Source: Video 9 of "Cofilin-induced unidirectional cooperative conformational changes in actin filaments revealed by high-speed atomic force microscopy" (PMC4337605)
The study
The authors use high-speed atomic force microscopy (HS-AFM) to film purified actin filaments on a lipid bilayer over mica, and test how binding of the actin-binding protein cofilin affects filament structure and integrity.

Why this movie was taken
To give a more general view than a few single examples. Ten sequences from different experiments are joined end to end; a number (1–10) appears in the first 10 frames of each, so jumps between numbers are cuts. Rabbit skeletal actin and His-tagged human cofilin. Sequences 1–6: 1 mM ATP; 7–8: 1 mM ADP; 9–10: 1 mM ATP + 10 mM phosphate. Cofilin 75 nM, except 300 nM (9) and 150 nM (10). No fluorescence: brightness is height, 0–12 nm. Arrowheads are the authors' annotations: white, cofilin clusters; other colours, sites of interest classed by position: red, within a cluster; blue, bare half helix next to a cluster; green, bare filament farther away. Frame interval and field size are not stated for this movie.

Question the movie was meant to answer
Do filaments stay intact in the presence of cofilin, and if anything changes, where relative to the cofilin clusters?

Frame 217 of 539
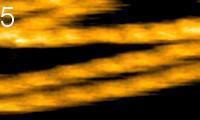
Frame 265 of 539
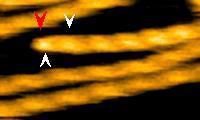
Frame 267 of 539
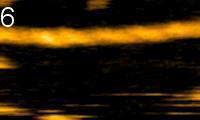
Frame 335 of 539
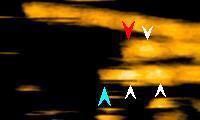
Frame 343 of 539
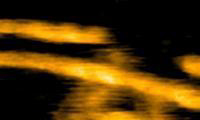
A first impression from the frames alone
Marked half helix tightens by about a fifth, and the weak site passes from between the marks to outside the second, before the filament parts. Seen: at frame 277 the authors' site lies between the two cluster marks. By frame 293 the marks are about 20% closer together and the site lies just beyond the second, where a thin, low, offset seam has formed. The filament parts around 304. Established: cofilin shortens half helices by about a quarter. Inference: this may capture local twist maturation (late cofilin binding, or overtwist spreading) that turns an in-cluster position into a cluster boundary shortly before failure. The 'within cluster' class would then depend on when the site is scored. Bowing or hand-placed marks could mimic the shift.

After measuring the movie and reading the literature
A crack, not tightening, precedes the break
The apparent tightening of two cofilin-coated turns comes from hand-placed arrowheads; in this one event a crack appears beside the second turn and stays in place for about 16 frames before the actin filament comes apart.

What could not be tested comes first: there are no raw heights, no stated frame interval for Video 9, no crest control on the right-hand piece, and no way to tell a cut filament held in contact from one with a strand intact.

The first reader saw two cofilin-coated turns draw a fifth closer while the weak site moved from between them to outside the second. The tightening is in the annotations. The white marks stay 26 px apart through 291, then are re-placed by hand at 17 to 31 px; frame 293 happens to be 20.

In the filament, the two crests are 27-30 px apart in 277-280. From 281 two peaks flank the red mark. The distance from the first crest to the right-hand peak grows to about 38 px, though that peak is measurable in only two frames after 291; spacing on the left piece keeps within about 3% by epoch means. Not all fits agree: one frame (285) gives 20.7 px and three fits fail. I read the apparent short spacing as the new peak left of the crack.

The seam is real. Height at the site is at or above its flanks in 7 of 7 frames before 284 and below them in 13 of 13 frames from 286 to 298. Much of that dip is no deeper than a normal valley elsewhere; the change at one place, with a side-step up to 5 px, carries the claim. Frame 300 looks nearly whole; the gap opens at 302.

Other events temper this. In Video 6 the in-cluster crack also comes before the gap, and spacing across it lengthens from 21 to 24 to 30 px. But earlier in Video 6 the same spacing falls from 21.3 to 18.6 px as the left crest begins to rise, and another decorated pair shortens by about 16% at 100-102. So genuine tightening can happen in these movies; it is just not what frames 277-293 show. Shortening during crack formation was found in 0 of 2 events measured. A held crack was seen in 6 of 14 breaks viewed, 5 of 10 red ones; eight opened within about one or two frames.

Does the class depend on scoring time? In the single event that could be timed, Video 6, the authors' 53 s matches the crack. Here the crack is some 4-7 px inside the outer crest, close to the class border of Figure 6D-E, so the red label is reasonable but near its limit, which the authors acknowledge. Cause remains untested. As written, the finding is an annotation artefact laid over an ordinary severing event.

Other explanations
1. Local twist maturation shortens the half helix (first reader). For: a peak 19-21 px from the first crest after 285; and in Video 6 real changes of this size do occur: the site's spacing falls 21.3 to 18.6 px over 86-99 while its left crest is still low and rising, and a decorated pair elsewhere falls from 19.8 to 16.6 px at 100-102. Against: once the Video 6 crack deepens its spacing lengthens, and in sequence 6 the old right-hand peak coexists with the new one at greater distance. 0.08 as the account of frames 277-293. Late decoration as a trigger of cracking is a separate, untested idea (1 event).
2. Drift or scan distortion. Left piece moves 4-6 px together, but spacing across the site grows about 10 px. 0.04.
3. Cofilin leaving the second half helix. For: right peak faint in 292-298. Against: seen at about 130 px in 287-291 and 299, and a side-step remains. 0.08.
4. Tip force opening or holding the site: not excluded; scan streaks at 289 and 294. Affects timing and cause, not the spacing verdict.
5. One strand broken, one holding: compatible, not separable from two cut ends in contact.

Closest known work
Nearest: PMC4337605 (source, opened): same kind of event, in-cluster severing close to a cluster end, with the crack and later gap of Video 6 printed in Figure 6A, and a stated limit that cluster ends are located only to a half helix. What is left as new is only the measured delay and fixed position in this event. PMC11296705 (opened, passages only): HS-AFM of cofilin and shortened half helices; severing at or near boundaries; no delayed parting in passages read. PMC7961102 (opened, passages only): simulated boundary interfaces; no imaging of a held crack in passages read. Four searches gave no held-crack paper by title or abstract, a narrow test.

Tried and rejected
Arrowhead spacing as a measure: rejected. Two-Gaussian fits after 282: unstable. Arrow masking as cause of the dip: rejected, 0 of 7 frames 277-283 dip under the same mark. Held crack as the general route: rejected. Held: main sequences 3, 5, 6, 7 (second red), Video 6 red, Video 10 seq. 2 (sequence 5 lies against neighbours and is less certain). Not held: main sequences 1, 7 (first red, blue), 8, 9, 10, Video 7, Video 10 seq. 3 red. Main sequences 2 and 4, Video 6 blue and other Video 10 breaks were not judged. Counts are by eye, not blinded.

